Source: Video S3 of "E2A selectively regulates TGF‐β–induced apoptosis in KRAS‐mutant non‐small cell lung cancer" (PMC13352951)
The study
The authors use siRNA to lower the transcription factor E2A in human lung cancer cell lines, and test how the cells respond to the cytokine TGF-β1, including growth, cell death and change of cell shape.

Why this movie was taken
It is one of four time-lapse conditions in A549 cells (mutant KRAS): control or E2A siRNA, each with or without TGF-β1 (5 ng/mL). By its caption this is E2A siRNA without TGF-β1; no treatment label is visible in the frames shown, so this rests on the caption. Grey is the transmitted-light image of the cells; green is NucView 488, a DEVD-based substrate that becomes fluorescent when caspase-3 is active. Single panel, IncuCyte live imaging. The printed clock runs from day 0, 0:00 to day 1, 8:00 (32 h) over about 9 distinct frames; the methods state an image every 2 h for 72 h, so the movie may be a subset. Scale bar 60 µm.

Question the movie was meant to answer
Does caspase-3 activity appear in E2A-siRNA cells without added TGF-β1, and if so when and in how many cells?

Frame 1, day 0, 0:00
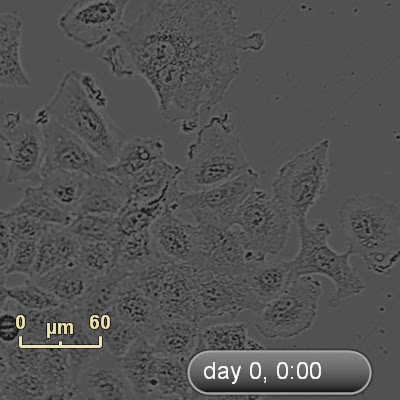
These A549 cells, a KRAS-mutant line from human lung adenocarcinoma, survive by keeping executioner caspase-3 as an inactive precursor. If initiator caspases cleave it, active caspase-3 cuts proteins at DEVD-type sites, dismantling the cell; it also cuts NucView 488, freeing a dye that binds DNA and lights up the nucleus. E2A is a basic helix-loop-helix factor that binds E-box DNA and, in other epithelial cells, can repress E-cadherin and influence proliferation. TGF-β1 can drive A549 cells toward a mesenchymal shape and, in some epithelia, toward death. By its caption, this condition lowers E2A without adding TGF-β1, so it asks whether E2A loss alone activates caspase-3; the frame cannot show how far E2A has fallen.

At the start the population looks viable, with no NucView signal in any cell. Most cells are flat, adherent and packed into an epithelial-like island, while those at its margin extend ruffled lamellipodia onto open substrate. One very large, spread cell beyond the margin may be polyploid, though DNA content is not measured. A single rounded cell at the island's far side, with a dark central band, is probably in mitosis; without NucView signal, its rounding alone is not evidence of apoptosis.

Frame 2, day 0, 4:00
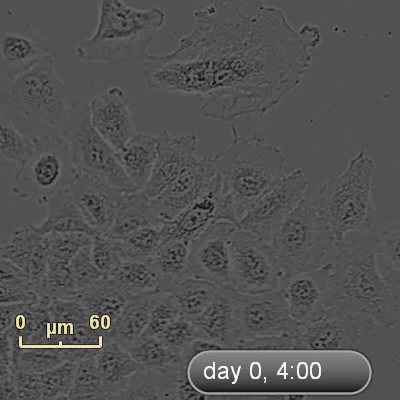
The cells are still alive and motile, and no nucleus has gained NucView signal, so detectable caspase-3 activity has not begun by 4 h. Neighbours are displaced in much the same direction, probably mostly a shift of the field, so I read motility from shape changes instead. The very large cell has polarised: its granular perinuclear material is now an elongated band toward one side, with a broad, thin lamella beyond it. This probably reflects actin-driven protrusion and actomyosin repositioning of the nucleus. At the island's right margin, a narrow cell has spread into a flat sheet, closing gaps with its neighbours.

The rounded cell with the central band is no longer recognisable where it would be expected. Completed division and flattening would fit, but daughters cannot be assigned across a 4 h gap. At the island's left edge, one cell has a compact, dense centre inside a still-spread cytoplasm; early mitotic rounding or stress are both possible, and without NucView signal it cannot be called apoptotic.

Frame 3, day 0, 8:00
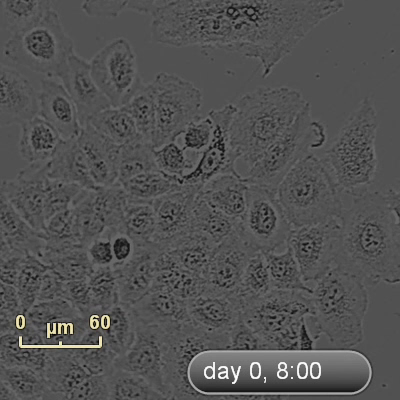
The culture is still proliferating, and no nucleus shows NucView signal, so caspase-3 activity remains undetected at 8 h. Inside the island, two small, dense rounded cells now sit side by side where cells had been flat. They are probably daughters just after cytokinesis, before integrin adhesions re-form and flatten them; dying cells can also round up, but neither is fragmented or NucView-positive.

Near where the compact cell sat at the island's left edge, two smallish cells with compact centres now lie close together. Division would fit and favours early mitotic rounding over stress, though the 4 h gap leaves lineage unproven.

Deeper in, two compact cells and the narrow, dark-edged cell now border a gap. Contraction, or division followed by incomplete respreading, could have opened it. The very large cell now has clear-centred vesicles beside its nuclear region, possibly macropinosomes or swollen endosomes, and a tapering process; vacuolation alone does not indicate apoptosis.

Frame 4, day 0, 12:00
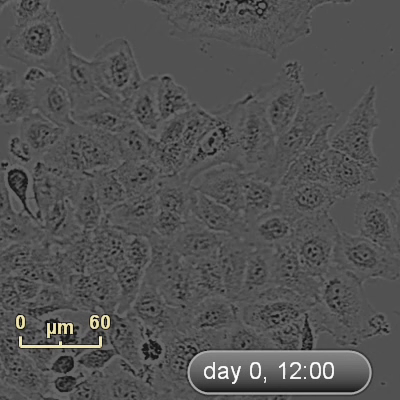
The population keeps dividing and rearranging, and no nucleus shows NucView signal, so caspase-3 activity remains undetected at 12 h. The paired rounded cells are gone from the island; flat cells with closely spaced nuclei occupy that region and no fragments remain there. This favours completed division and respreading over death, though lineage is unproven.

The gap deeper in has closed as surrounding cells spread across it, so the opening was reversible, probably through renewed lamellipodial protrusion and cell-cell contact. The very large cell has drawn its tapering process back by about 10 µm into a pointed corner, and its vesicles have slid sideways along the island while most of its near edge stayed put. This fits internal repositioning and local retraction rather than collapse.

Low in the island, one cell has rounded around coarse, dark clumps. Mitotic chromosome condensation or early apoptotic condensation could explain this, and the missing NucView signal does not settle it. Two compact cells nearby may be recent daughters. At the left edge, a dense cell trails a long tail, suggesting contraction with incomplete detachment, while small lobed, granular bodies at several margins could be ruffles, blebs or cell remnants.

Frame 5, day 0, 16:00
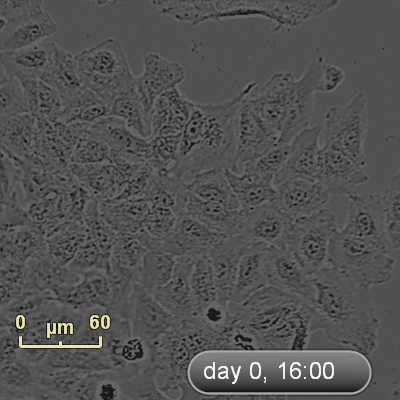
The culture remains viable overall and no nucleus shows NucView signal, so caspase-3 activity is still undetected at 16 h. Low in the island, however, several cells are now compact and darkly clumped where one was before. Condensed mitotic chromosomes could explain this, with several cells dividing at about the same time; caspase-independent or early apoptotic condensation could too. A clumped rounded cell sits near where the earlier one was. If it is the same cell, over 4 h of condensation suggests delayed mitosis or death more than routine division.

The two compact cells nearby have given way to flat cells, favouring respreading daughters. Most of the lobed marginal bodies are gone, which fits transient ruffles or blebs but does not exclude detached remnants. The tailed left-edge cell is no longer identifiable; respreading, detachment or leaving the field are possible.

The very large cell has pulled its near edge about 17 µm away from the island, leaving that edge concave and dense, as expected where actomyosin contracts a rear between adhesive corners. Short spikes at one corner may be retraction fibres, but the long straight line below it is probably a mark on the substrate: it was already there at 8 h, and a parallel line lies on open substrate elsewhere.

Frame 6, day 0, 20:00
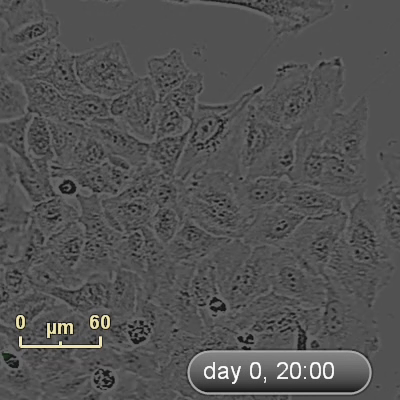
Caspase-3 has probably begun to act in one cell: low at the island's left edge, a shrunken, dark body carries faint NucView signal where only flat cytoplasm was evident 4 h earlier. Condensation together with DEVD cleavage fits early apoptosis, with cleaved dye only starting to accumulate on DNA, though the signal is weak and needs to persist. One cell cannot be attributed to E2A loss, since cultures have background death.

Four clumped cells low in the island remain near their earlier positions. One has changed from a compact mass to a rounder body with separated dark clumps, a second has opened from a solid mass into a ring-like one, and a third keeps the separated clumps it already had. This persistence weakens my suggestion of simultaneous routine division; mitotic delay or death without detectable DEVD cleavage fits better. A new dense, ring-like rounded cell inside the island lacks NucView signal and could be mitotic or dying.

Most cells stay spread, and marginal cells extend fresh lamellae. The very large cell draws in its concave edge by about 6 µm more while its near corner holds its place, so its rear is still anchored there.

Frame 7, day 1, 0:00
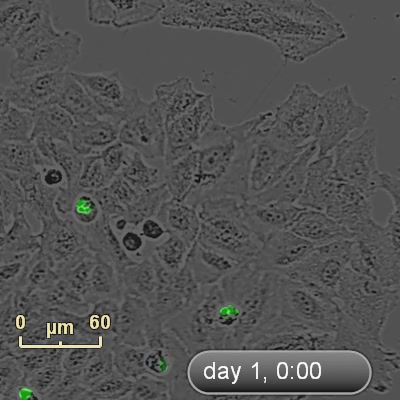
Caspase-3 activity has gone from one doubtful cell to four NucView-positive cells among many that remain spread. The faint cell low at the island's left edge has become bright, confirming that its early signal marked apoptosis as cleaved dye accumulated on DNA. Allowing for a shift of the field, two of the four clumped cells low in the island have probably also turned positive; the other two now lie beyond the view or behind the clock label. The ring-like rounded cell inside the island is probably the large, bright one by position, although a dense unlabelled round cell to its left resembles it more. So my idea of death without DEVD cleavage weakens: condensation came before detectable caspase-3 activity. Mitotic delay leading into apoptosis is possible, but unproven.

Two dense round cells newly sit side by side inside the island, with a small body near them. Like the dense cell to the left, they lack NucView signal; the pair could be daughters, though the small body could be a dying cell's fragment. The study's control siRNA field without TGF-β1 also holds one bright cell, at its edge, at this time, so some of this death may be background.

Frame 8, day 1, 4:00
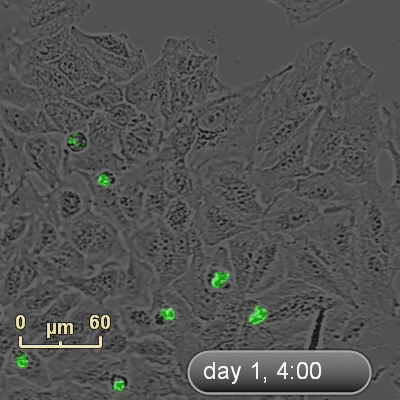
Caspase-3 activity persists in cells already committed to apoptosis, strengthens in one of them, and probably appears in one more. The four earlier NucView-positive cells can be followed, allowing for the field's shift and some drift. The formerly ring-like cell has shrunk from about 18 to 12 µm, and the clumped cell low in the island, only partly labelled before, now carries a bright, condensed nucleus. This fits continuing substrate cleavage, chromatin condensation and loss of cell volume. The dense round cell left of the ring-like one has probably turned positive, again after rounding.

Seven cells now carry signal, but not all three additions are new deaths: one has probably entered the view from below, and another lies where the clock label previously hid the cells. By position these two are probably the remaining clumped cells seen at 20 h. If so, every clumped cell of that time has gone on to caspase-3 activity, so that condensation was an early sign of death, or a mitotic arrest that ended in it.

The paired round cells have given way to flat, NucView-negative cells, favouring daughters that respread, though lineage is unproven. Most neighbours stay spread and attached, so apoptosis remains scattered rather than population-wide.

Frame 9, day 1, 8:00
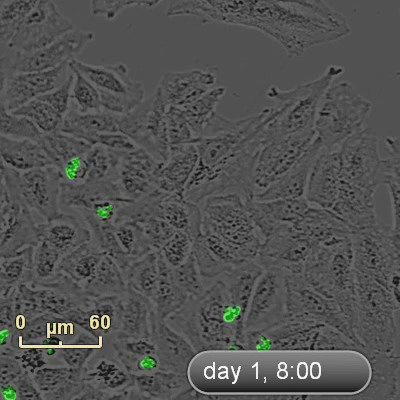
Apoptosis is progressing to nuclear break-up while caspase-3 activity probably reaches a few more cells. Six of the seven earlier NucView-positive cells can probably be followed, and the seventh has probably left the view as the field shifted. The upper-left one, patchy and round before, now has a bright, lobed nucleus, and the rightmost, partly behind the clock label, has become a cluster of granules. This fits caspase-activated DNase and loss of lamin support fragmenting chromatin. A bright nucleus at the left edge is probably newly active, since nearby cells moved toward that edge rather than in from it. Two small, weak signals are also new, either early activation or apoptotic fragments, one of them cut by the label.

Low in the island, two cells now show coarse dark clumps without NucView signal. Earlier clumped cells turned positive, so these may follow, though mitosis remains possible. At the free margin, one broad lamella has narrowed to a dense-tipped process, probably retracting.

So without added TGF-β1, activity appears faintly at 20 h, clearly by 24 h, and in a scattered minority by 32 h. The study's control siRNA field without TGF-β1 shows only two small or weak signals at this time, so the death here looks above background, though each condition is a single field.

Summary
A549 cells hold caspase-3 as an inactive precursor. Once initiator caspases cleave it, it dismantles the cell and cuts NucView, releasing a dye that binds DNA. Through 16 h, no cell showed NucView signal. The epithelial-like island stayed attached and motile: marginal cells extended and withdrew lamellae, a gap at 8 h closed by 12 h, and paired rounded cells gave way to flat ones, probably daughters respreading. From 12 to 16 h, several cells low in the island condensed around dark clumps. Four were still condensed at 20 h, when one shrunken cell first showed faint signal. At 24 h four cells were positive, probably including two of the clumped ones. By 28 h seven carried signal; two of the additions had been out of view or hidden, and were probably the remaining clumped cells. At 32 h some positive nuclei were lobed or granular, fitting chromatin break-up, while most neighbours remained spread. Death was therefore scattered and asynchronous within a largely viable, rearranging population.

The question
Yes, by the caption's condition, caspase-3 activity appears without added TGF-β1, in a minority of cells. It is absent from 0 to 16 h, faint in one cell at 20 h, clear in four at 24 h and in seven at 28 h. At 32 h about seven bright nuclei and two small weak signals, possibly fragments, are visible among many unlabelled cells. The movie answers "when" to within 4 h, and "how many" approximately, because the field shifts and labels hide cells.

The study's other movies put this in scale. In the video that is, by elimination, control siRNA without TGF-β1, no more than one bright cell and a few small or weak signals appear in any frame, in a larger and denser field. Control siRNA with TGF-β1 has one bright cell at 20 h and about three by 32 h. E2A siRNA with TGF-β1 has about fourteen positive bodies by 16 h and roughly thirty or more by 32 h. So E2A siRNA alone goes with modestly more apoptosis than the control, and far less than E2A siRNA with TGF-β1. Each condition is one field over 32 of 72 h, with differing density and display and no readout of E2A, so the small difference from control is suggestive only.

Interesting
1. Clumped cells were condensed about 4 to 8 h, and perhaps 12 h, before NucView signal, and all four seen at 20 h probably turned positive. This could mean delayed mitosis ending in death, or early apoptosis below detection. The control siRNA field also holds dark, clumped cells without signal, so condensation is not special to E2A loss. Confidence is moderate for the order, low for the cause. Imaging H2B-labelled chromatin every few minutes with NucView, with and without caspase inhibition, would separate them.

2. NucView-positive cells lay within the island, not at its free margin, and at 32 h their bodies sat among spread neighbours without obvious gaps. Crowding or nutrient limitation might favour death there, although the denser control field shows fewer positive cells, so crowding alone is not enough. Neighbours might seal over or engulf remains. Confidence is low, with few cells and no depth information. Mapping deaths against local density, and confocal imaging with membrane and pH-sensitive labels, would test both.

3. The very large cell formed clear vesicles by 8 h, kept remodelling its edge and stayed NucView-negative while in view. It may be a polyploid cell that resists apoptosis. Confidence is low from one cell. DNA-content measurement with single-cell tracking, and dextran uptake to identify macropinosomes, would test this.

